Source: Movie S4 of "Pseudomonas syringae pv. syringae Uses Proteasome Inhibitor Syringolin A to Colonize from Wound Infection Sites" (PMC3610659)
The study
The authors ask what syringolin A (SylA), a small proteasome inhibitor made by the plant pathogen Pseudomonas syringae pv. syringae, does during infection of Nicotiana benthamiana leaves. They compare wild-type bacteria with ΔsylC mutants, which cannot make SylA.

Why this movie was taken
It is one of a set filming bacteria in culture and at different stages of leaf infection. Here GFP-expressing ΔsylC bacteria of strain B728a were infiltrated into a leaf at 10^8 bacteria/ml and filmed 6 h later by confocal microscopy. Single panel. Green is GFP in the bacteria; red is chloroplasts of the host leaf, according to the captions of companion movies. Stated length is 200 s; the file has 51 frames, so about 4 s apart if evenly spaced. No clock or scale bar is printed. The caption gives the frame as 512×512 µm, but this may mean pixels, since the paper says the bacteria are 1–2 µm long; the scale is unsure.

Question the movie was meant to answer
At this time after infiltration, do the bacteria in the leaf move or stay in place, and does this differ between individual bacteria?

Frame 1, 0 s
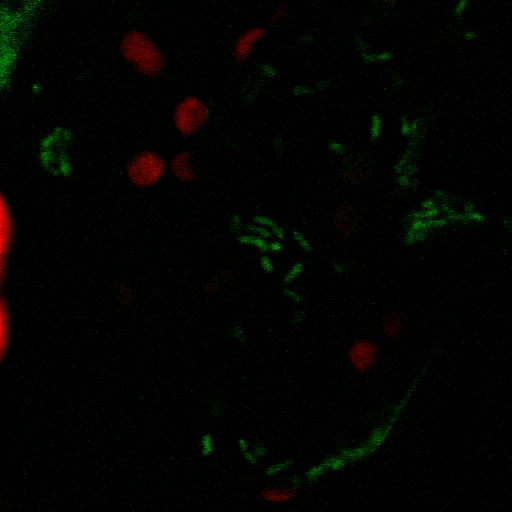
The GFP-labelled *Pseudomonas syringae* are living among leaf cells of *N. benthamiana*, most likely in the apoplast, the wall-bounded, air- and fluid-filled space where this pathogen normally multiplies. From there it can swim with polar flagella or settle against plant walls and inject effectors through its type III secretion system. Wild-type B728a also releases SylA, which diffuses into host cells and blocks their proteasomes; these ΔsylC bacteria cannot, so the movie probes how they behave without the toxin.

Six hours after infiltration, the population is unevenly distributed. Individual rods lie scattered, while others form a loose group in mid-field, dense patches nearby and a small ring-like cluster close to the chloroplasts. Many rods in the loose group lie nearly parallel, which could reflect recent division or crowding on a surface. Other bacteria trace a long arc, probably following the curved wall of a plant cell. The host chloroplasts remain compact and discrete, giving no sign of gross collapse of those cells; the cell outlines themselves are unlabelled.

A sharp rod is only one that lies in the focal plane, and a faint one may simply lie deeper, so one frame cannot separate swimmers from attached cells. The broad glow at the upper left corner could be massed bacteria or plant autofluorescence.

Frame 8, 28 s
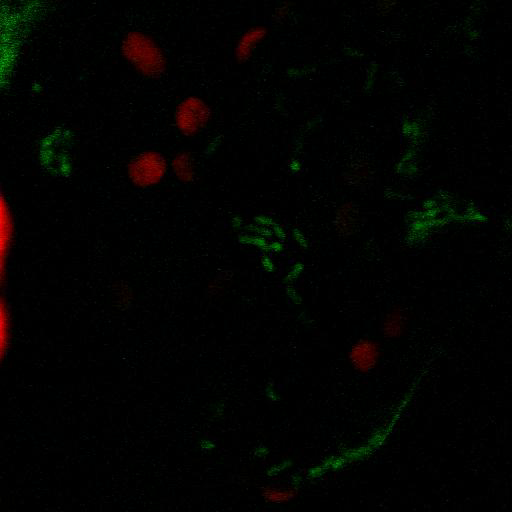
The ΔsylC population is split into two behaviours: bacteria held in place and bacteria free in apoplastic fluid. The parallel rods of the central group, the ring, the dense patches and the arc keep almost the same positions and orientations over 28 s, so these cells are probably attached to plant walls, to each other or to a shared matrix. The chloroplasts stay put too, so the leaf is not drifting and the movement is the bacteria's own or that of the fluid around them.

Between the central group and the upper chloroplasts, single cells shift, turn and leave the focal plane within seconds, with no obvious shared direction. Near the arc's lower end, a loose rod flips orientation repeatedly while its neighbour along the wall stays still. Flagellar swimming could do this, but so could Brownian tumbling of unattached cells; at 4 s spacing, identities are hard to follow. Sharpness does not predict attachment: several crisp rods moved away, while faint ones in the patches stayed.

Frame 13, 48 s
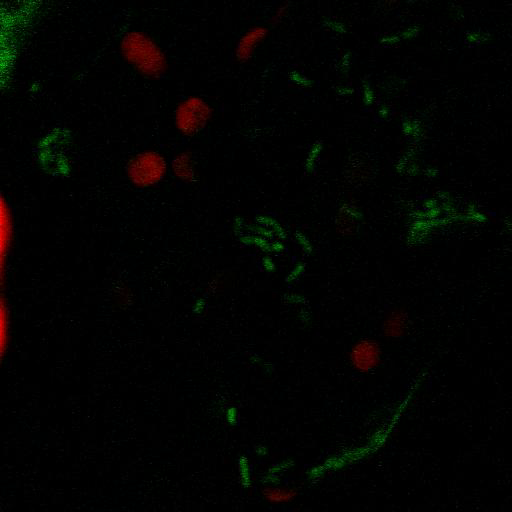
The free ΔsylC bacteria mostly jitter and turn near where they are, which fits Brownian motion or loose tethering better than sustained swimming. A rod in the open space left of the arc changes orientation almost every frame, yet seems to wander only a body length or two in 20 s. If the rods are 1–2 µm long, as the paper says, the field spans only tens of micrometres, so a fast flagellar swimmer could cross much of it between frames; brief runs could therefore be missed. Nearby, two rods appear end to end at 44 s and fade by 48 s, possibly an undivided pair tipping out of focus.

The settled population is also changing membership. A dim cell lodged between the arc and its neighbouring rod kept its place until 28 s, but its site is empty from 32 s, when a faint flat body lies next to it; that cell probably came loose. Conversely, just above the right-hand dense patch, a level rod shows from 44 s at a spot that was empty before, perhaps a cell settling. Two faint rods just below the central group swivel almost in place, suggesting weak attachment. The ring, dense patches and the rest of the arc stay fixed.

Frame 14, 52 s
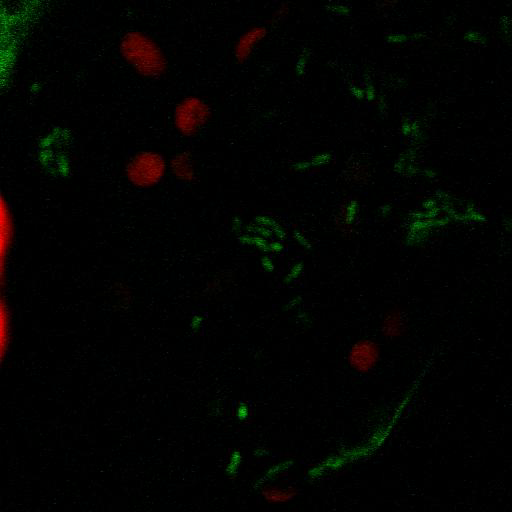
The loose ΔsylC bacteria keep turning and shifting by about a body length or less, so passive motion in apoplastic fluid, some of it restrained, still explains them best. For a rod 1–2 µm long in water, Brownian motion alone could move it a micrometre or two and largely randomise its orientation in 4 s, so no flagellar thrust is needed. In the space left of the arc, the upper rod shortens and brightens, probably tipping toward end-on, while the one below swings to the opposite slant. Right of the central group, a rod swivels upright almost on the spot, and the faint rods beneath that group also turn in place, supporting weak tethering.

Above the central group, one steep rod gives way to two end to end: an undivided pair rolling into focus, or two cells meeting. Four seconds is too short for one cell to become two. The ring, dense patch and arc stay fixed.

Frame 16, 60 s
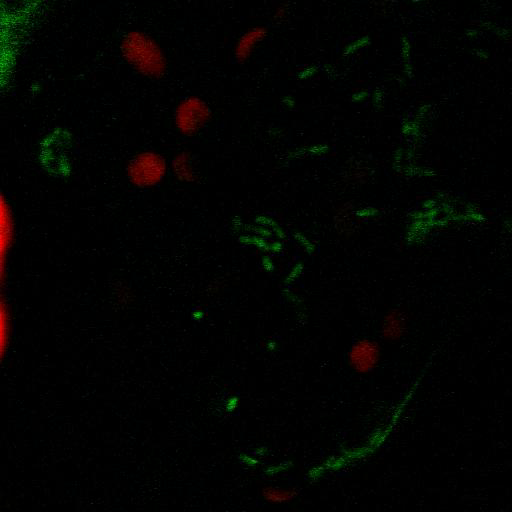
The loose ΔsylC bacteria are still reorienting without clear swimming runs, while the central group, ring, dense patch and arc hold their places. That contrast, seconds apart in the same leaf, fits free and attached cells better than a flow sweeping everything along.

Some held cells can pivot. Just above the right-hand dense patch, beside the level rod that has stayed since 44 s, a faint body that leaned through 52 s is replaced from 56 s by an upright rod on nearly the same foot. It is probably one cell swinging about an attached pole.

Among the upper bacteria, a body nearly twice the length of single rods seems traceable: roughly level at 52 s, slanted at 56 s and upright at 60 s, with its centre shifting about a body length or less. It is probably two daughter cells not yet separated, turning as one unit. The end-to-end pair above the central group is less certain, because the cells look apart at 56 s and close again at 60 s.

Cells also move in depth: below the central group, a blur at 56 s is probably the cell that sharpens into a dot at 60 s.

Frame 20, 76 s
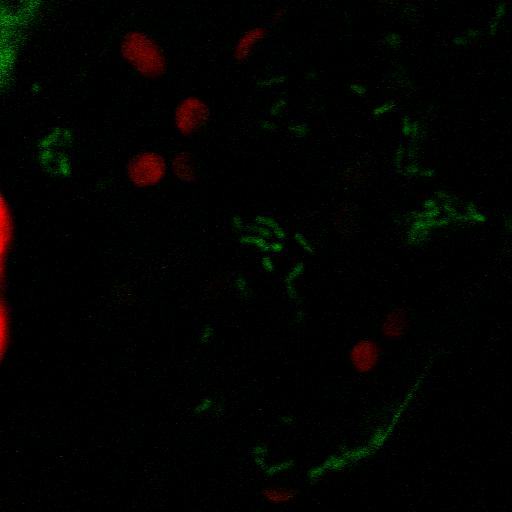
The two-way split persists: the central group, ring, dense patch and arc hold their places while loose ΔsylC cells turn, drift and change depth. Left of the arc, the upper rod goes from end-on to lengthwise and back, moving about a body length in 16 s. The lower one keeps close to its spot until 72 s; at 76 s a fainter rod lies just over a body length away. That could be a larger Brownian step, a released tether, a brief swim or a different cell.

Beneath the central group, a faint rod swings like a hinge near the lower end of a fixed one, and they appear joined by 72 s. This strengthens the case for attachment, perhaps between recently divided sisters. By contrast, the rod right of the group shifts, turns upright and vanishes by 72 s, so if it is the one I saw swivelling earlier, it was probably free.

The comma-shaped cell near the arc at 64 s probably turned during the scan; its body need not be bent.

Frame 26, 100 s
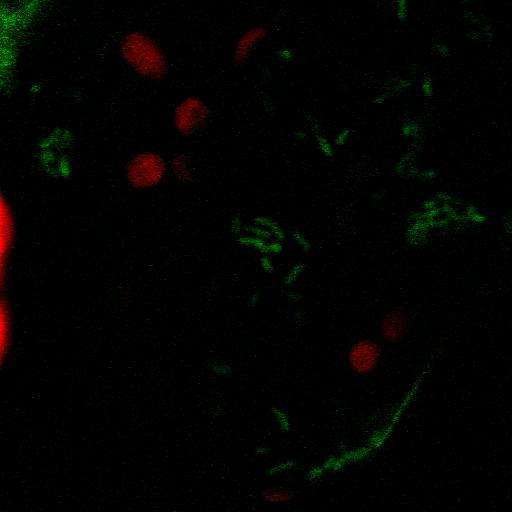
The loose ΔsylC cells keep sampling the fluid around the settled ones, and one of them appears to settle. Among the upper bacteria, where the view ends, a rod lies nearly level at 84 s, upright at 88 s and level again at 92 s, shifting only about half a body length each time. At 96 and 100 s a rod of similar length stands upright there with its centre unmoved. Probably one cell kept turning until it attached, although a second cell could have landed.

Contact alone does not anchor a cell. One free bacterium reaches the lower edge of the central group by 84 s, lying beside a fixed cell, and is gone at 88 s. Farther up, two rods meet in a V at 96 s and are apart at 100 s, probably a chance encounter rather than sisters separating.

Restraint looks real for other cells. The hinge-like rod under the central group fades and returns at nearly the same site, and the upright rod above the right-hand dense patch leans again from 92 s. The loose rod by the arc's lower end turns upright at 80 s and is gone by 84 s, leaving only the dim settled cell it had overlapped.

Left of the arc, wandering rods mostly step about a body length or less, with larger jumps between 92 and 100 s if identities hold. The ring, dense patch and arc hold.

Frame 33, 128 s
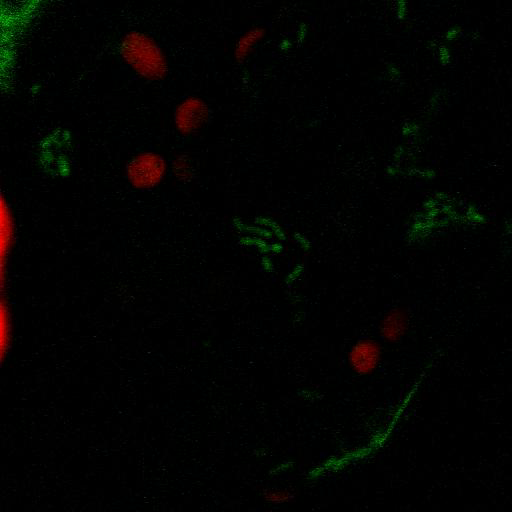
The ΔsylC rod that stopped at the far side of the upper fluid space now looks genuinely attached: from 100 to 128 s it keeps its place and upright angle while loose cells around it turn and drift. Another held cell pivots rather than stays rigid: above the right-hand dense patch, the rod that had leaned since 92 s stands upright again from 112 s on nearly the same foot.

A loose cell beside that patch is harder to judge. It is a faint blur at 100 s, sharp and slanted by 108 s, flatter at 112 s, lost at 116 s, end-on at 120 s, faint at 124 s and gone from the spot by 128 s. When visible between 104 and 124 s its centre stays within about a body length, whereas a freely diffusing 1–2 µm rod in water should usually wander several micrometres in 20 s. A nearby wall or tether could hold it, but the gap at 116 s means two cells may be involved.

The two rods in the V overlap at 104 s and no longer form a pair by 108 s, so the contact did not hold. By 128 s the space above the central group is almost empty of in-focus cells, probably because they moved in depth. Left of the arc, one rod drifts about one to two body lengths, reorienting repeatedly. The central group, ring, patch and arc have not moved, and I see no clear swimming run.

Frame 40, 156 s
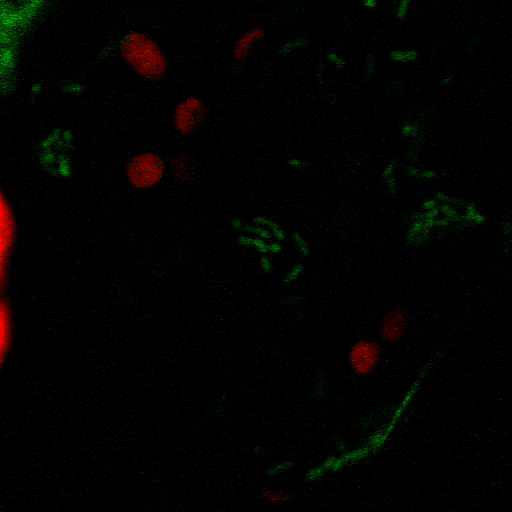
A held ΔsylC cell may be coming loose above the right-hand dense patch. The pivoting rod there stands upright until 148 s, leans again at 152 s and is missing from its site at 156 s, when two bodies lie end to end just beside the spot. One could be that cell, released; the other is probably the loose rod that has lingered here since 128 s, clear of its neighbours at 140–144 s, back beside them at 148 s, and always within about a body length. Sinking out of focus is the alternative, but the level rod next to it stays visible.

Attachment also allows turning without release: the rod fixed among the upper bacteria tilts by about 20° between 132 and 140 s and keeps the new angle, with its centre unmoved.

The free cells keep exchanging between depths. The region above the central group, almost empty of in-focus bacteria at 128 s, holds several dots and rods again by 144–148 s, and another rod sits just above the group at 156 s, so that emptiness was a passing shift in depth. A free cell also comes into focus above the ring by 148 s and drifts roughly a body length by 156 s.

Left of the arc, the wanderers fade from focus. The central group, ring, patch and arc hold, with no clear swimming run.

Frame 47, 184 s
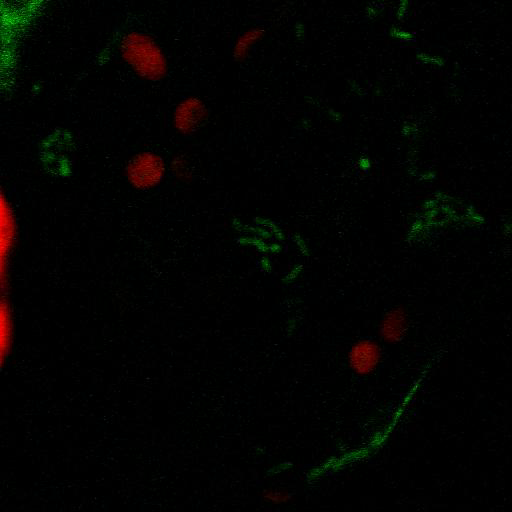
A loose ΔsylC cell drifts away from beside the right-hand dense patch, while the patch itself loses no visible member. The two bodies that lay end to end there at 156 s are more than a body length apart at 160 s. The upper one fades by 164 s, and the site of the pivoting rod stays empty, so a release there remains plausible. The lower one seems traceable from 164 to 184 s, slanted, dot-like, flat, then end-on, moving two to three body lengths toward open fluid, though it is faint at 172 s. It could be the released cell or the rod that lingered here. Its steps share a rough direction, but it turns throughout and moves far more slowly than a flagellar swimmer, so Brownian motion suffices.

Another cell above the central group reorients while shifting about a body length or less between 156 and 180 s, perhaps held by a nearby surface if it is one cell. Among the upper bacteria, two rods meet at 160 s and no longer touch at 164 s, another passing contact, while the rod fixed at the far side of that space does not move. The central group, ring, patch and arc hold, so most settled cells stayed settled.

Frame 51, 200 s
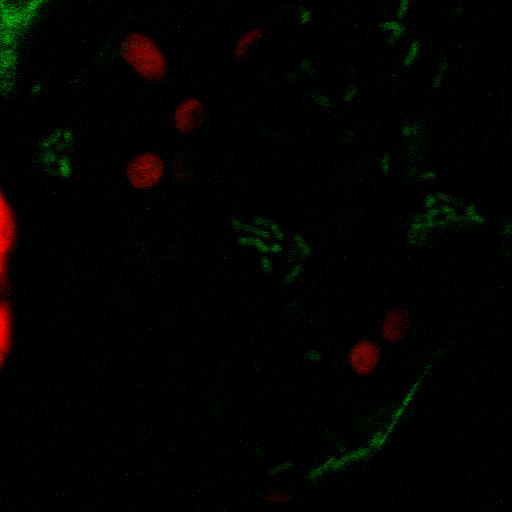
Free ΔsylC cells are still meeting and parting in the apoplastic fluid. The end-on cell I followed away from beside the right-hand dense patch stays compact through 188 s, but two rods lie side by side near its site at 192 s. By 196 s one is end-on and the other flat, two to three body lengths apart; at 200 s only an upright rod is clear near the lower position. A second cell may have risen into focus, or the bright spot may have been two cells aligned in depth, so my single-cell track is less certain. They could be sisters parting or chance neighbours; the steps, one to two body lengths, are within what Brownian motion allows.

The rod fixed among the upper bacteria since 96 s still holds. A loose rod touches its free end at 188 s and another body overlaps it at 192 s, but the contact is broken at 196 s, so a settled cell does not readily capture a passing one.

The central group, ring, patch and arc keep their places to the end. At this stage the population thus contains both persistently settled and mobile bacteria. Slow sampling leaves flagellar swimming unproven, and only matched wild-type movies could show whether SylA alters this balance.

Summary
The ΔsylC *P. syringae* probably occupy the apoplast between *N. benthamiana* cells. Without SylA, they cannot use it to block host proteasomes, though B728a should still have its other virulence tools. Six hours after infiltration, they share this space in two states. From 0 to 200 s, the central group, ring, dense right-hand patch and arc hold their places, probably attached to walls, each other or a matrix. Around them, loose cells turn, shift by about a body length and change depth. Some are held yet pivot: a rod beneath the central group hinges in place (60–76 s), and one above the right-hand patch seems to switch between leaning and upright (56, 92 and 112 s). A few cells appear to change state. A dim cell beside the arc leaves its site at 32 s and the pivoting rod is gone by 156 s, while a level rod holds from 44 s and an upper rod turns until 92 s, then stays put from 96 s to the end. Contacts between cells near 84, 96–104, 160 and 188–192 s did not visibly lead to settling. I saw no sustained swimming run and no completed division.

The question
Some bacteria move and others stay in place, so individuals clearly differ, and a few probably switch. The settled groups keep nearly the same pattern throughout, while the loose cells among the upper chloroplasts are rearranged almost completely within 20 s; the nearly stationary chloroplasts rule out whole-leaf drift. The movie answers only partly how cells move. Loose cells typically shift about half a body length in 4 s, and the distance grows roughly with the square root of time over 12 s, as in a random walk. Brownian motion, with tethering in some cells, suffices, but cells were linked to their nearest neighbour and fast runs could be missed. The focal plane also shifts slowly, since one deep chloroplast dims to about a third, so gradual losses such as those left of the arc by 156 s may be depth effects. The companion wild-type movie at the same time also shows both settled and moving rods, with more of the labelled area moving; one leaf site of each, with different crowding, cannot show an effect of SylA.

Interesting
First, some cells pivot about a nearly fixed point, and the rod that stopped at 96 s later tilted by about 20° at 132–140 s without shifting. They may be held at one pole by pili, flagella or matrix, a possible step between roaming and settling. I am moderately sure of restraint, unsure of the tether. Filming faster in three dimensions, with pilus and flagellum mutants and killed cells, would test this.

Second, settled rods in the central group lie parallel or end to end throughout. They may be sisters from local growth, or cells aligned by a surface. The arrangement is clear, its origin is not. Co-infiltrating two differently labelled strains would show whether groups are clonal.

Third, settled cells follow a stable arc while loose cells occupy neighbouring open areas, so leaf architecture may set where bacteria settle or roam. I am fairly sure of the pattern, but walls are invisible. A wall stain and an apoplastic fluid dye in depth stacks would show whether the arc is a wall and the open areas fluid pockets.

